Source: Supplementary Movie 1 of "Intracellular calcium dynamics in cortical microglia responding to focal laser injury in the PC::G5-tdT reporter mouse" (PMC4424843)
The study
The authors use two-photon microscopy through a cranial window in isoflurane-anesthetized adult mice to film microglia in the superficial cortex, and study their shape, process movement and intracellular calcium with and without a small laser injury, inflammatory priming (LPS) or drugs.

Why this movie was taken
It is the tdTomato (red) channel of a focal laser injury experiment, apparently without LPS. Aif1(Iba1)-IRES-Cre; PC::G5-tdT mice express tdTomato and the calcium indicator GCaMP5G; in these layers nearly all labeled cells are microglia. Red shows cell shape, not calcium; the green channel is a separate movie. Single panel. The injury was made with the focused two-photon beam; the paper says the site is visible as a bright autofluorescent sphere 10–15 µm across. tdTomato bleaches gradually during imaging. Standard acquisition was 8 s per frame in 20 min sessions; the exact time span of this file is not stated, and no clock or scale bar is printed.

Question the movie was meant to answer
What, if anything, do microglial cell bodies and processes do near and far from a focal laser injury?

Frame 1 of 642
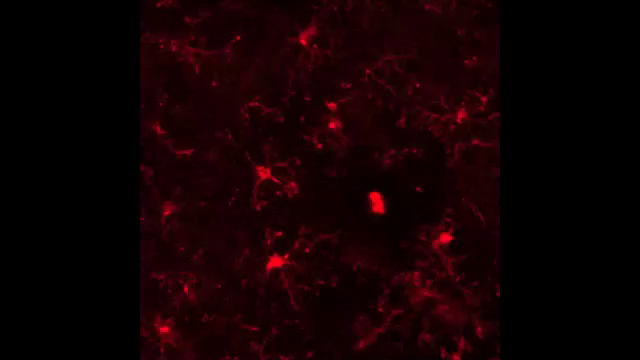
Microglia, the resident immune cells of the cortex, fill this tissue as spaced-out individuals, and tdTomato in their cytoplasm reveals small cell bodies with thin, branching processes. From other in vivo work, the bodies mostly stay put while the processes constantly extend and retract, sampling neurons, synapses and vessels. Damaged cells release ATP, which is converted partly to ADP. Microglia sense these nucleotides largely through P2Y12 receptors, and nearby processes then grow up the gradient and wall off the damage. The experiment asks how far that call reaches, and whether whole cells move or only their arms.

The injury appears to have been made already: a compact, intensely bright body without processes fits the autofluorescent laser lesion better than a microglial soma. Almost no labeled processes occupy the tissue immediately around it, so the response has probably barely begun. That gap could also reflect a vessel, a boundary between territories, or local bleaching or damage by the beam. Several microglia border it, and they still carry branches in several directions with no clear bias toward the lesion. Distant cells look similarly ramified, consistent with surveillance. Some fragments without a body are probably arms of cells above or below the focal plane.

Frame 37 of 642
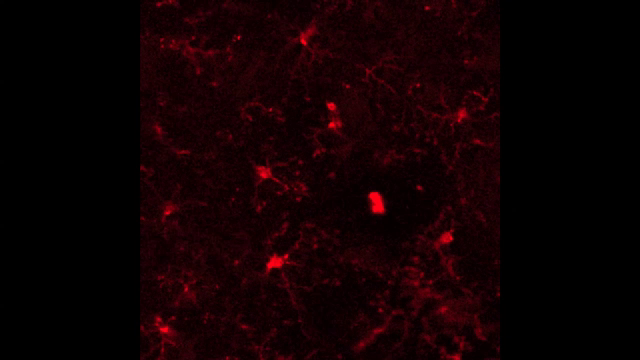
The microglia are remodelling their fine arms while their cell bodies hold position, and they show no collective convergence on the presumed lesion yet, at most slight crowding of process ends at the outer border of the gap. Beside it, one bordering cell turns a compact, curled process ending into a looser spray of small tips that reaches slightly toward the bright body. Its neighbour rearranges its branches without net advance. Distant microglia also reshape twigs, so the one small advance could be early attraction or ordinary surveillance. Actin turnover probably drives these tip changes, though this label cannot show it.

The bright body keeps its shape and the tissue around it remains nearly empty. Each recorded image stays on for a little over four frames of this file, so at 8 s per image only about one minute has passed. Purinergic attraction draws processes inward over several minutes in other in vivo work, so the absence of a front this early does not argue against the bright body being the laser lesion.

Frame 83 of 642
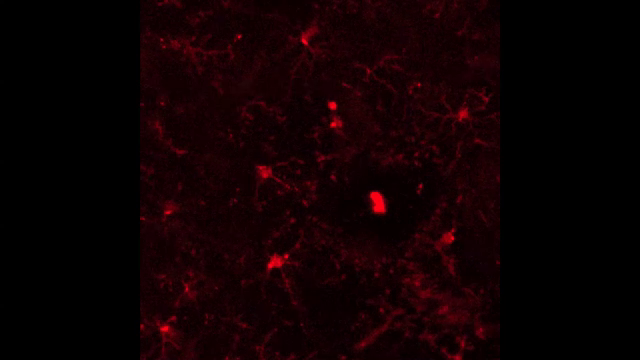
The microglia around the gap are still reshaping their outer arms with their bodies in place, and an inward bias now appears on every side, about two and a half minutes into the recording. Small, rounded process ends gather along the gap's border, clearly on the side facing the paired bright bodies but also below and beside the lesion, while the inner gap stays as dark as before. The tip spray of one flanking cell breaks into dots lying slightly nearer the bright body. These dots could be swollen leading ends, which other in vivo work describes on processes drawn to ATP, or simply thin arms crossing the focal plane.

No arm reaches the bright body, and the inner gap stays empty except for an isolated fragment that gradually lengthens and becomes two-lobed without approaching it. Distant microglia keep branches in all directions, so any attraction is local. A border that fills from all around the bright body strengthens the lesion interpretation. A nucleotide gradient spreading from it would fit, though damage or bleaching of arms already inside the gap may explain why the centre began empty.

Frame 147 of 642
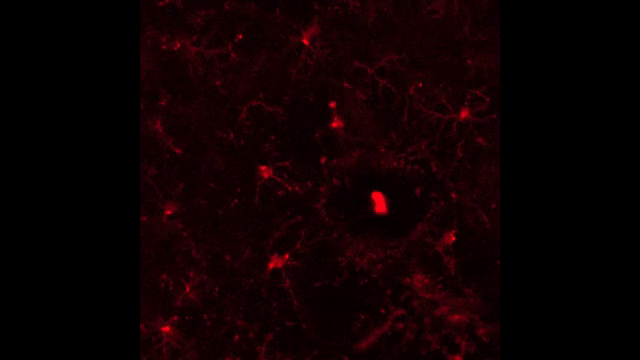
The microglia bordering the gap are now advancing on it: their fine arms form a nearly closed ring around the bright body, and over about two minutes that ring moves inward from every side. Scattered process ends at the edge facing the two left-hand microglia give way to a thin, continuous band that follows the gap's curve, and the lower of these cells stretches an arm toward it. The cell beside the lesion's upper flank ends an arm in a bright tip at the ring. On the near side of the well-branched microglia, dots partly resolve into thin branches pointing toward the gap, which suggests some of them were arms crossing the focal plane rather than swollen tips.

The cell bodies hold position, and no arm reaches the bright body. The lone fragment inside the gap dims and shrinks late in this stretch, by withdrawal, loss of focus or bleaching, so it was not an early scout. Distant microglia stay ramified. A fixed boundary such as a vessel could make arms run along an edge, but it would not make that edge contract, so attraction is the better reading. A nucleotide gradient sensed through P2Y12 probably orients the arms, though this label cannot show it.

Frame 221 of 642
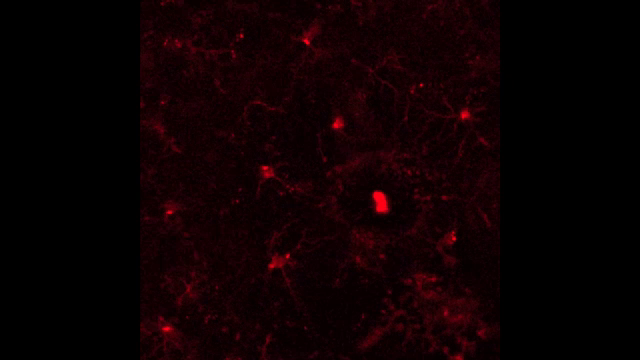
The nearby microglia keep converging on the lesion with their arms while their cell bodies stay put. Their process ends form a ragged ring around the bright body, and the ring goes on tightening from all sides, so the empty zone shrinks further. The advance is clearest on the flank below the well-branched microglia, where rows of small tips move inward at the ends of long parallel branches. The cell on the opposite flank, below the gap, also sends a thin arm toward it, and the left-hand microglia lengthens its lesion-facing arm toward the ring. No tip visibly touches the bright body yet. Above the lesion, the outer of the two paired bright bodies fades out, by withdrawal or by leaving focus.

At about seven minutes, this is an ordinary pace for such a response: other in vivo work on photodamage also finds a ring of processes closing at a steady speed of about 2 µm per minute (PMC6513965). Contraction this even supports the bright body as the laser lesion and as the source of a diffusible cue. A nucleotide gradient sensed through P2Y12 probably steers the tips, though this label cannot show it. Distant cells show no matching bias.

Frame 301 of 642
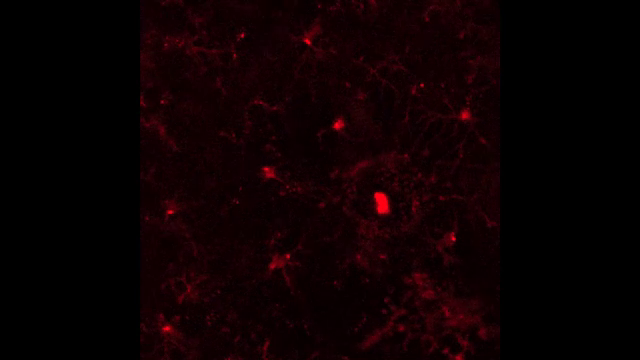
The microglia around the lesion keep drawing their process tips inward, so the cordon tightens while every cell body stays in place. Below the well-branched microglia, the rows of small rounded tips move closer to the bright body, and on that flank several gather into an elongated cluster just outside it. Process material also edges in from below. A narrow, broken rim with little label remains, so contact is not yet clear.

The bordering cells can now be tied to the ring. The microglia facing the lesion from the left sends thin strands from its beaded arm as far as the cordon, and the cell below it holds a long arm toward the same place. The left-hand cell also loses a branch pointing away, while the cell above the lesion shortens a long arm to a stub. This would fit membrane and cytoskeleton being shifted into the attracted processes, though focal drift could also hide thin arms.

A distant cell shows branches spread around its body with no lesion bias, so the directional response remains local. Convergence from several sides supports a diffusible cue, probably ATP or ADP.

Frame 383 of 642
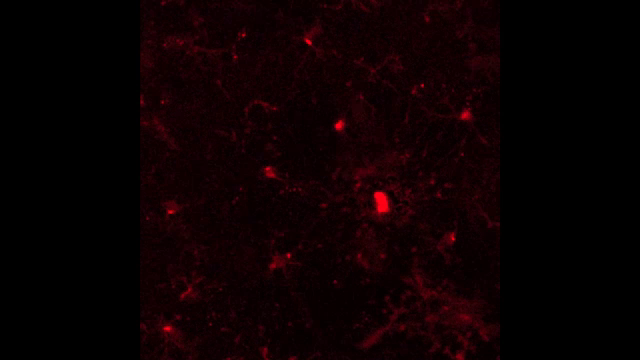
The microglial cordon closes onto the lesion, as bordering cells bring their leading tips up to its edge without moving their bodies. About twelve minutes into the recording, the dark zone that surrounded the bright body has filled on all sides. Below the well-branched microglia, the elongated cluster of tips breaks up into a fine mesh against the bright body, while process material fills the clear rim on the opposite side and along its lower edge. First contact is likely, and the bright outline begins to broaden slightly, though glare from the lesion hides the exact boundary.

The arc of material above the lesion thins as the inner zone fills, which suggests processes are travelling inward rather than only adding length. The well-branched microglia still trails parallel branches toward the lesion, whereas the cell above is almost a bare body, so redistribution of arms remains tentative and may differ between cells. Distant cells still show no lesion bias. Enclosure probably helps confine damaged material, but this label cannot show engulfment.

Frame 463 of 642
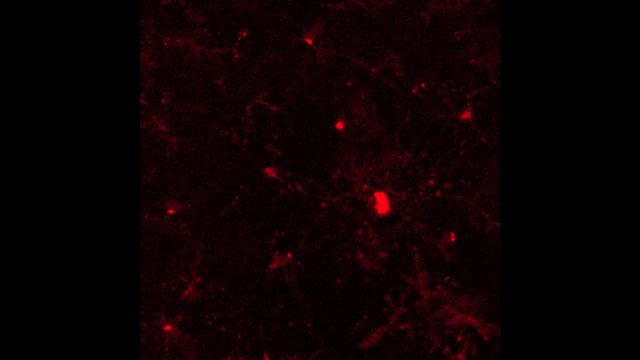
The bordering microglia are now holding and rearranging their arms around the lesion rather than advancing as a front, while their cell bodies stay in place. On the flank below the well-branched microglia, the fine mesh thins out and a long, slender process stands out from near the bright body out toward the field's edge. Fainter arms approach from the opposite side, so the cordon looks more like radial spokes than a crowd of tips. The arc above the lesion also spreads into diffuse material, with one small cluster beside the lesion's upper edge.

The bright outline broadens as the mesh thins, so some tips may have settled onto the lesion's surface, although brighter autofluorescence would look similar. The spokes could be trailing shafts behind tips that have arrived. A dark strip reopens beneath the lesion after having filled, which suggests arms there either withdrew or were drawn in against it. Distant microglia still show no lesion bias, so recruitment remains local.

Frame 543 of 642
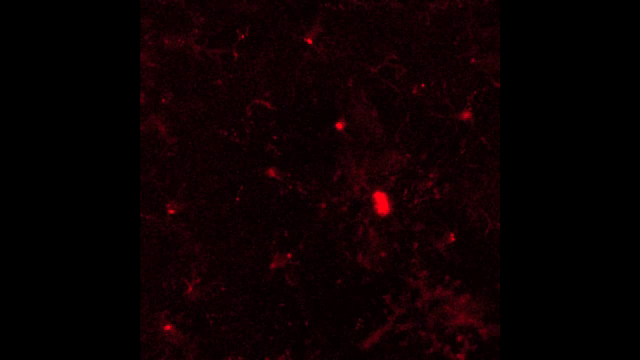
The microglia have stopped advancing and are holding their arms around the lesion, with no cell body moving in. On the flank below the well-branched microglia, the cluster of tips thins further, yet the long slender process behind it persists: it grows fainter but can still be followed from a beaded inner stretch near the lesion out to a forked twig toward the field's edge. Individual arms therefore outlast the crowd of tips, so a trailing shaft remains a fair reading.

The thinning is confined to that flank, while label above, below and on the left-hand side of the lesion persists or strengthens and distant tissue dims only a few per cent. Bleaching alone therefore does not explain it. Tips may be withdrawing there, perhaps as a nucleotide signal falls, or merging with the bright outline, which keeps broadening. A small change of depth could also hide them. The cordon has not dispersed. Far away, one upper-left process end opens into a small fork with no lesion bias, consistent with continuing surveillance.

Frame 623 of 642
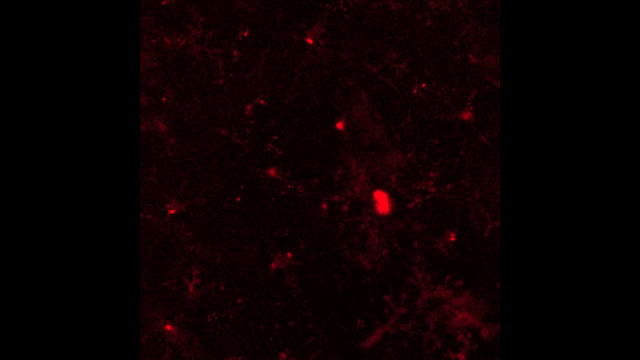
The microglia are keeping their arms gathered around the lesion on a plateau, with no new wave of recruitment and no cell body moving in. On the flank below the well-branched microglia, the thin radial process stays in place, with two bright beads at its inner end and a faint shaft running outward, while its innermost end stops just short of the lesion. Process material still lies above, below and to the left-hand side of the lesion at about the same level relative to distant tissue. The response has therefore settled rather than reversed, and a falling nucleotide signal, if there is one, has not released these arms.

Far away, surveillance continues without lesion bias: the small fork near the upper left collapses early into a rounded tip and mostly stays that way, while the curved arm below it shortens from one end into a compact hook. So far, the response is local and made by processes, consistent with a short-range cue such as ATP or ADP. Whether the arms truly seal the damage remains unresolved.

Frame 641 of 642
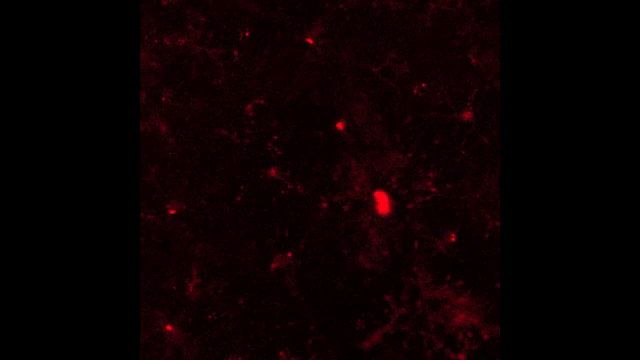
The microglial response stays on its plateau to the end of the movie, about twenty minutes after the first frame: arms remain gathered around the lesion, nothing new is recruited, and every cell body holds its place. On the flank below the well-branched microglia, the radial process keeps its inner, beaded stretch beside the lesion while its outer part becomes harder to trace. Diffuse process material persists above and below. Some distant twigs shift slightly, without lesion bias.

Across the movie, then, nearby microglia sent processes toward the damage without moving their bodies, and distant cells did not join. The arms closed in within about twelve minutes and then held. That speed and range fit a nucleotide gradient acting through P2Y12, though neither is measured here. The plateau could mean that the cue has faded or that the arms have reached their target. Bleached tdTomato and a single focal plane leave complete sealing and engulfment unproven.

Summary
Cortical microglia patrol the brain with motile processes while their cell bodies stay mostly in place. In other in vivo work, damaged cells release ATP, and microglia sense ATP and ADP largely through P2Y12 and steer nearby processes toward the damage. The movie fits that system, though no signal was measured. The file repeats each image about 4.3 times, so it holds about 150 images, or 20 min at 8 s per image. At frame 1, bordering cells were branched without a clear bias, and a nearly unlabelled zone surrounded the lesion. Process ends gathered at its border by frame 83 (about 2.5 min) and formed an inward-moving ring by frame 147 (4.5 min). The ring closed steadily from all sides through frames 221 and 301 and reached the lesion's edge by about frame 383 (12 min). From roughly frame 463 (14 min) to the end, arms stayed gathered, with some tips thinning on one flank. If the lesion is 10–15 µm across, the ring moved at roughly 1.5–4 µm per minute, close to the 1.6–2.6 µm per minute reported for photodamage elsewhere (PMC6513965). Labelled somata did not migrate toward the lesion; the small shift shared by cells and lesion is drift.

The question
The movie answers it in large part. Near the lesion, processes converged while somata stayed put: as distant tissue dimmed, label around the lesion rose by more than half between frames 83 and 301 and then held. Strands from bordering cells can be followed to the ring. Far away, processes kept remodelling without visible bias, as at frames 301, 543 and 641. The response was therefore local and made by processes. A second lesion in the same study shows the same empty disc and closing ring. Several things remain open: there is no pre-injury period or uninjured control, no scale bar, and only one focal plane. The starting gap could be laser bleaching or killed arms, or an early withdrawal such as PMC6513965 saw at some sites. Complete sealing and engulfment are not shown. Calcium is not shown.

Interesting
First, bordering cells lose some branches as the cordon forms. The microglia on the left drops one pointing away, and the cell above the lesion loses an arm and the outer of its paired bright bodies (gone by about frame 183). The well-branched microglia keeps its lesion-side branches. This could be reallocation of membrane and cytoskeleton, or a process or second cell leaving focus. Confidence is low; volumetric imaging with a bleach-resistant label and uninjured controls would test it.

Second, small bright spots persist in several somata and along one beaded arm as the surrounding tdTomato fades. In the two-channel movie of the same recording they are about equally bright in both channels, unlike tdTomato-filled processes elsewhere. This favours autofluorescent lysosomes holding lipofuscin over stable tdTomato, though GCaMP5G signal is possible. Spectral imaging in unlabelled mice and CD68 or LAMP1 staining would help.

Third, the bright lesion outline is steady until about frame 340, then grows by over a third as the processes arrive. In the two-channel movie it grows more in the tdTomato channel than in the green one, and the second lesion also broadens after its ring closes. Processes wrapping the lesion is the likeliest reading, but spreading damage or brighter autofluorescence could contribute. Confidence is moderate; separating autofluorescence spectrally and blocking P2Y12 would distinguish these.

